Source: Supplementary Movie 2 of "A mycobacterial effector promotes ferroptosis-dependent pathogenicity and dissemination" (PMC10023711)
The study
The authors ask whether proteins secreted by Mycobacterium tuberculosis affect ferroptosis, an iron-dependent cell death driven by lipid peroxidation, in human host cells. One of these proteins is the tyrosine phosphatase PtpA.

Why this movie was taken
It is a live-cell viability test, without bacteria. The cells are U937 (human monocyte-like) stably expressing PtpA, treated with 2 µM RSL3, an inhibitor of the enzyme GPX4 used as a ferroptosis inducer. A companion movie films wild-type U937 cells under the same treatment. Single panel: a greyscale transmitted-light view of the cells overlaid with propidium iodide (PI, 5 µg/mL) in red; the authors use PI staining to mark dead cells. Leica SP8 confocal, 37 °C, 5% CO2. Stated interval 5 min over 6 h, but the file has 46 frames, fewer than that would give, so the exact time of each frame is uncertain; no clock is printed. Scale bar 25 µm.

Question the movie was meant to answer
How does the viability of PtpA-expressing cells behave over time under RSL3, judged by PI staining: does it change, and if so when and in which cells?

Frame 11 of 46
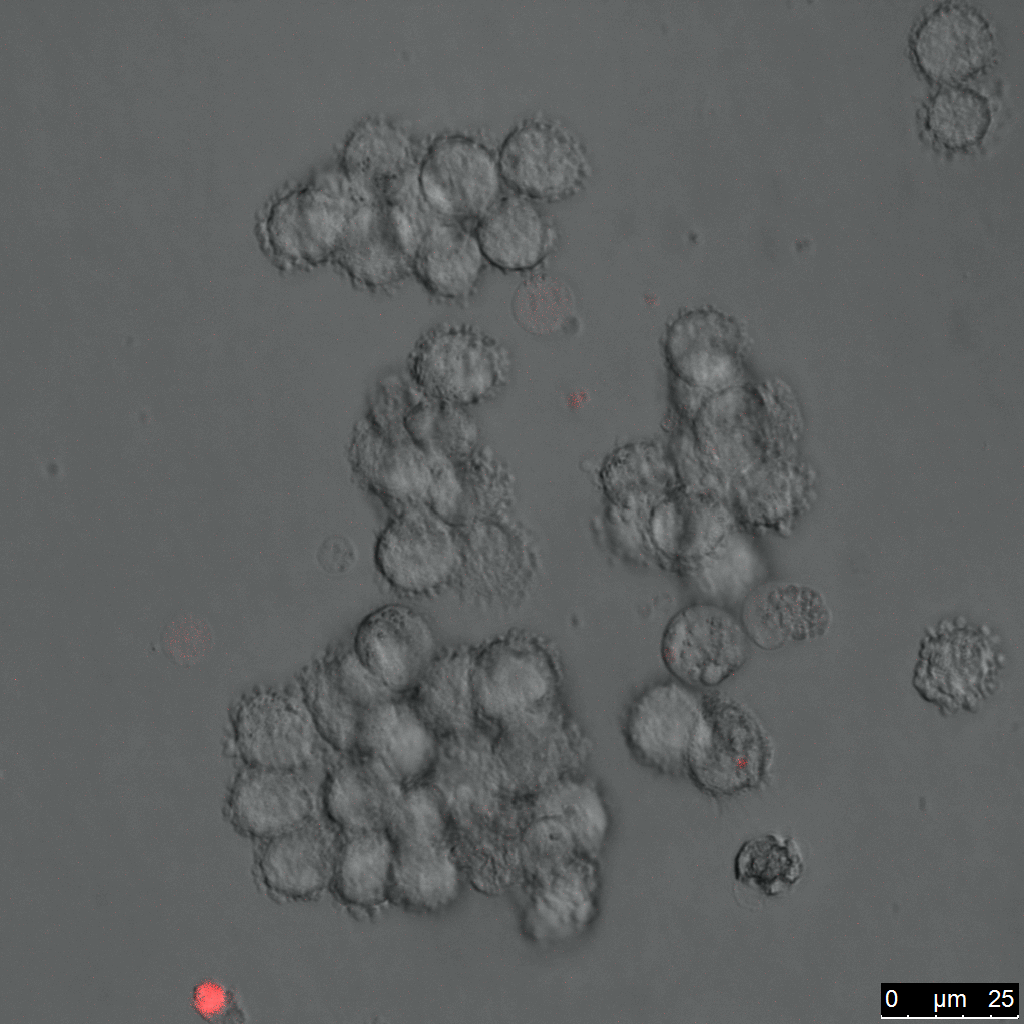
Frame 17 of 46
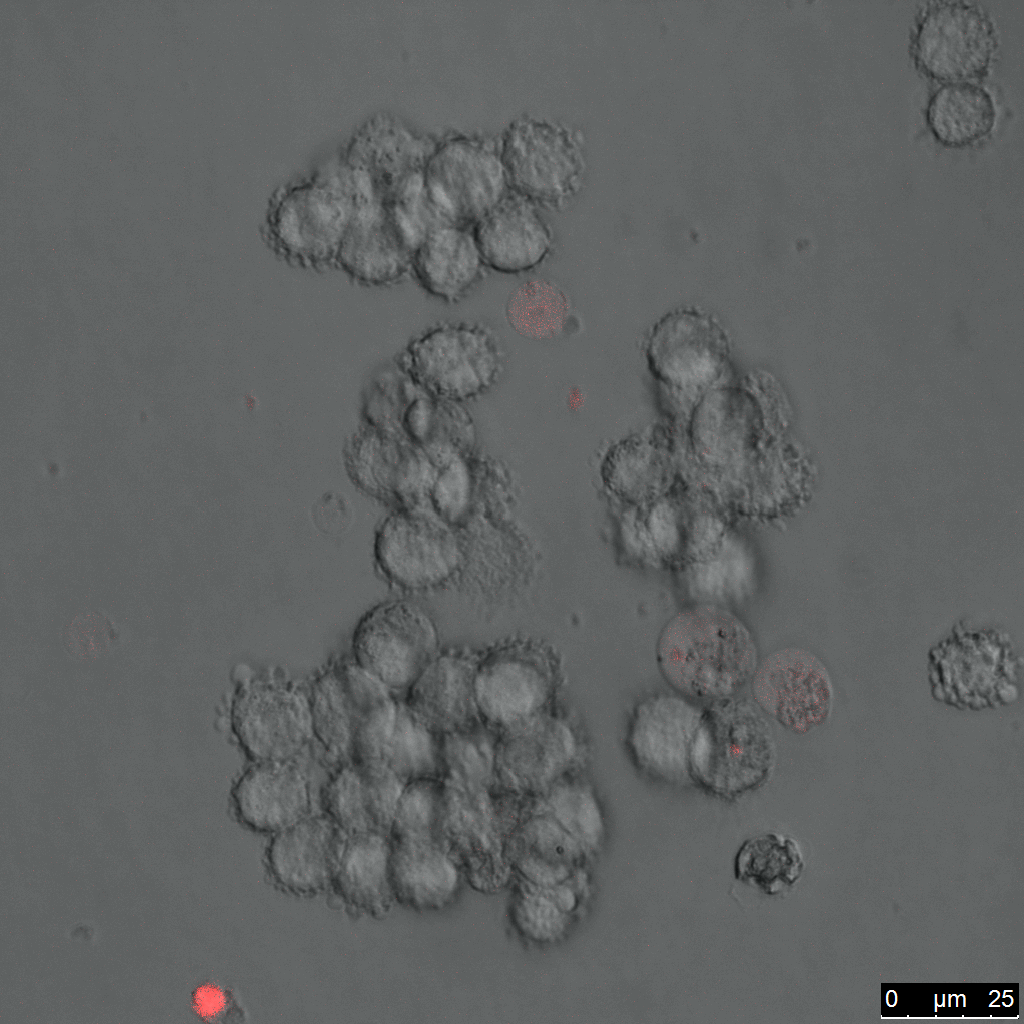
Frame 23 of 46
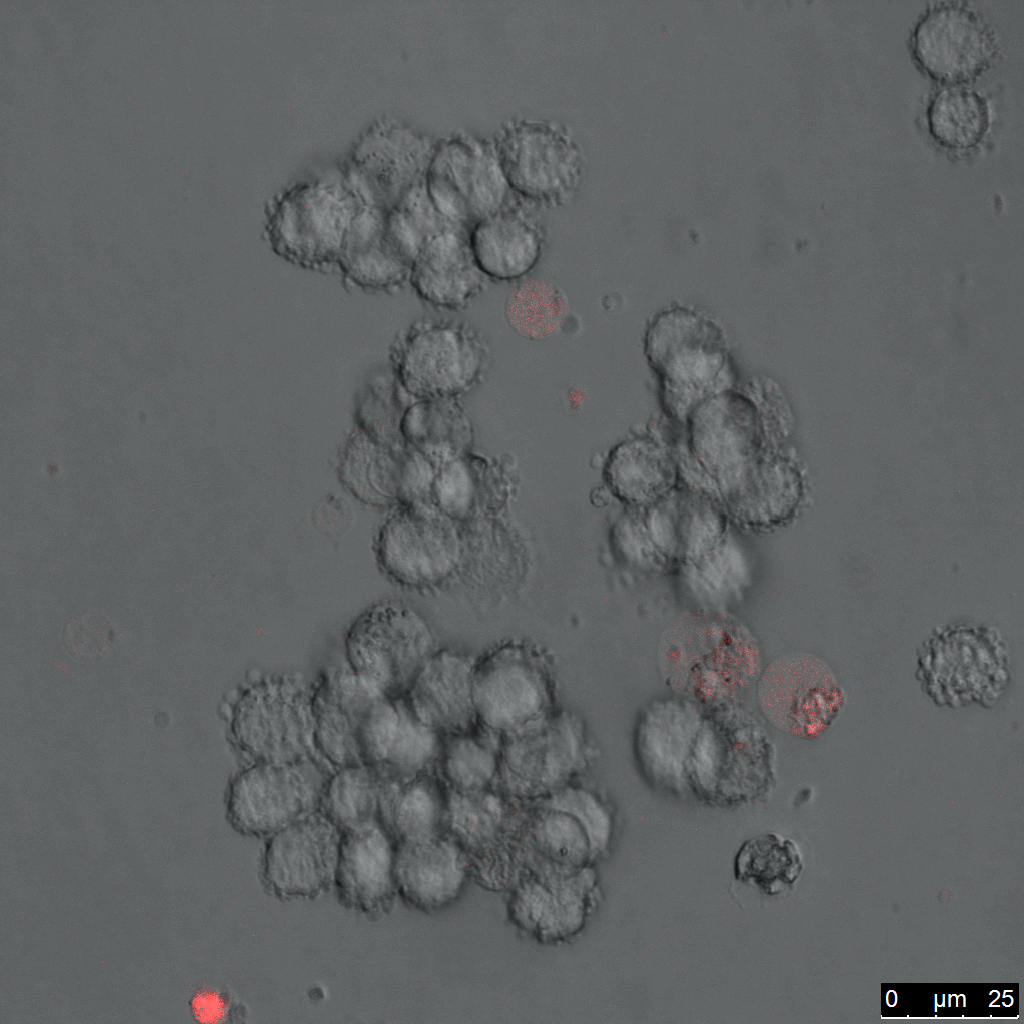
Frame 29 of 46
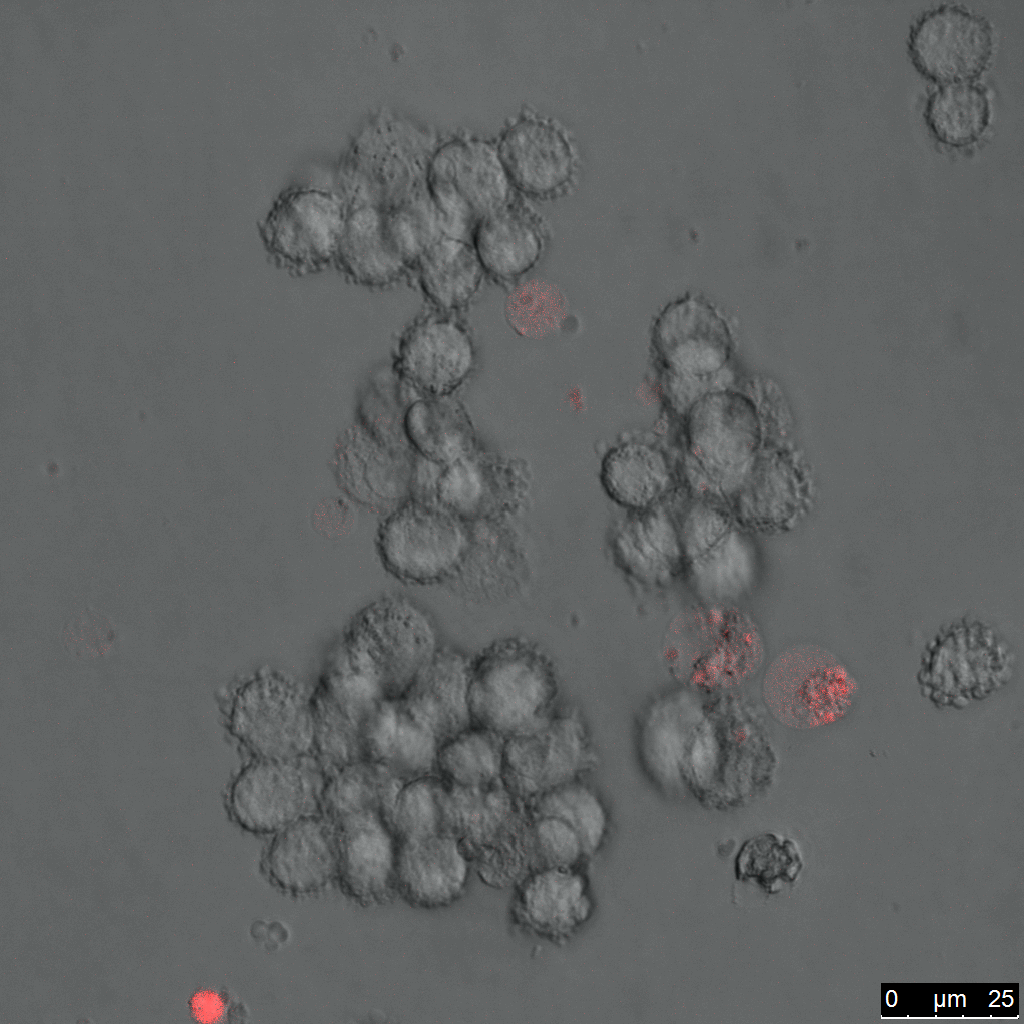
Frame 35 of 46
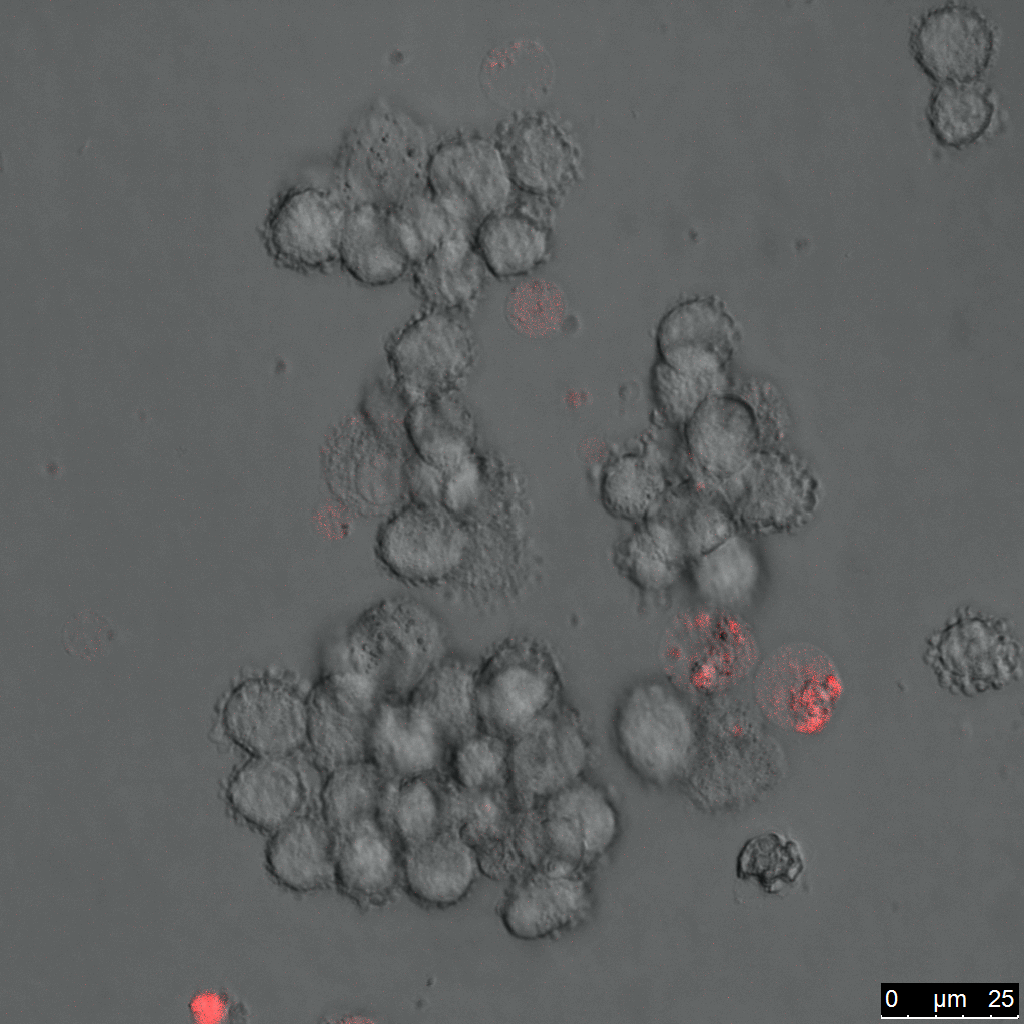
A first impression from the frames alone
Cells pale and swell well before the nucleus takes up PI. Seen: all three fully visible late deaths lose contrast and broaden before their nuclei stain. The lead is about four frames in one cell and more than ten in the other two. The upper cell is a balloon about 20 µm across by frame 38, while its PI is still faint. Known: lipid peroxidation can open small membrane pores that pass ions and water before larger solutes. Inferred: there is a long sublytic phase in which the cell is failing but PI still scores it as alive, so PI gives late death times and undercounts injury. Flattening or a focus shift could explain some of the paling, but not the final ballooning.

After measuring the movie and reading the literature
Dying cells fade and spread before dye uptake
In three of three trackable cells dying under a ferroptosis drug, the cell body faded and spread for roughly 10 to 65 minutes before the nucleus took up the death dye, an order of events already described for this kind of death.

What cannot be tested comes first: these movies have no volume, dry mass, calcium, lipid-oxidation, graded-dye or rescue data, and the wild-type film has no trackable death. Cause, pore size and any effect of PtpA on timing are therefore untested.

What is seen: in 3 of 3 fully visible late deaths the cell pales and spreads before its nucleus stains. The upper cell's free edge is steady until about frame 26, then moves out about 6 µm by frame 40; its width goes from about 13 to 21 µm, and clear nuclear PI comes at frames 39-42. The middle cell pales and widens at frames 21-25 and stains at 36. The lower cell widens from about 26, pales at 32-34 and stains at 36-37. The paper's timed figure fits 5 min per frame, giving about an hour in two cells and 10-20 min in the third. Focus is steady and no frames repeat; granules in the upper cell stay sharp while they separate. Edge positions are read by eye, because automatic edges failed and ROI texture did not separate these cells from controls.

What goes against the reader: the round balloon appears together with PI, not before it, in the upper and lower cells. A trace of PI is already above most controls during swelling in two of three cells (0.33 and 0.73; negatives' 95th percentile 0.114), although 7 of 159 PI-negative regions show similar haze. So a membrane that passes water but bars PI is not shown. Paling does not predict staining within the movie: a pale granular cell stays PI-negative throughout and another turns pale at frame 44 without PI; a fading wild-type cell, probably out of focus, also lacks clear PI.

The likeliest cause is ordinary ferroptotic swelling followed by permeabilization, inferred from published work rather than shown here. The nearest paper, with the same drug and dose, reports calcium rise, rounding and a swelling bleb before PI in single cells and delay by osmoprotectants. Later work places swelling upstream of NINJ1-dependent PI uptake; whether nanopores are involved is disputed. The source paper does not discuss it: Fig 1b arrows mark only stained cells, and Fig 3 and Supplementary Fig 1 give endpoints. What is left is lead times for three cells and a practical caution that bright nuclear PI was a late mark in them.

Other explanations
1. Flattening or spreading at constant volume in the early phase, about 13%. FOR: one plane; a thin pale granular cell stays PI-negative from f7 to f46. AGAINST: round balloon and PI follow in the three cells.
2. Focus shift, about 5%. FOR: a WT cell loses texture (5.7 at f1 to 3.2 at f22), looks blurred and has no clear PI. AGAINST: main-movie sharpness is flat and granules stay crisp.
3. Overlap and movement of neighbours, about 7%. FOR: fixed-ROI texture varies as much in controls, and the lower cell's neighbour withdraws at f33-35. AGAINST: free-edge movement in kymographs.
Modifier, not an alternative: display threshold and slow PI binding lengthen the apparent lead but do not explain earlier edge movement.

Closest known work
NEAREST, opened: PMC8167089. Same: RSL3 2 µM, single-cell confocal; calcium rise, rounding and a swelling bleb, then PI; osmoprotectants delay death. Differs: NIH-3T3, HT-1080 and Mda-157 cells; rounding rather than paling is timed.
Opened: PMC10987646: macrophages and fibroblasts; swelling and ballooning precede NINJ1-dependent PI uptake. Differs: mouse cells and knockouts.
Opened: PMC10657445: swelling triggers NINJ1 in ferroptosis.
Opened: PMC11283900: review; nanopores still disputed.
Abstract only: PMC3720895, U937 swelling then rupture after electric pulses; PMC6994697, phase imaging of lytic death.
LEFT AS NEW: only lead times for three PtpA-U937 cells, and a tentative trace PI haze during swelling in two of them. No new mechanism.

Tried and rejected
Fixed-ROI texture as a paling measure: control ROIs vary about as much (5-14), so it does not discriminate. First nuclear ROI centres were misplaced, corrected in a check. Automatic edge finding failed in many frames, so widths are by eye. A further PI cell at the bottom edge is cut off and shows PI as it comes into view, so no lead can be judged. Lower-cell whole-ROI baseline is contaminated by a bright PI spot; a smaller ROI gives 0.12 at f30-34. Trace haze is not specific: one of ten hand-placed controls averaged 5.4 SD and others had brief peaks to 7.3 SD; 7 of 159 ROIs exceed 0.2; small late red rises also occur in two WT cells.

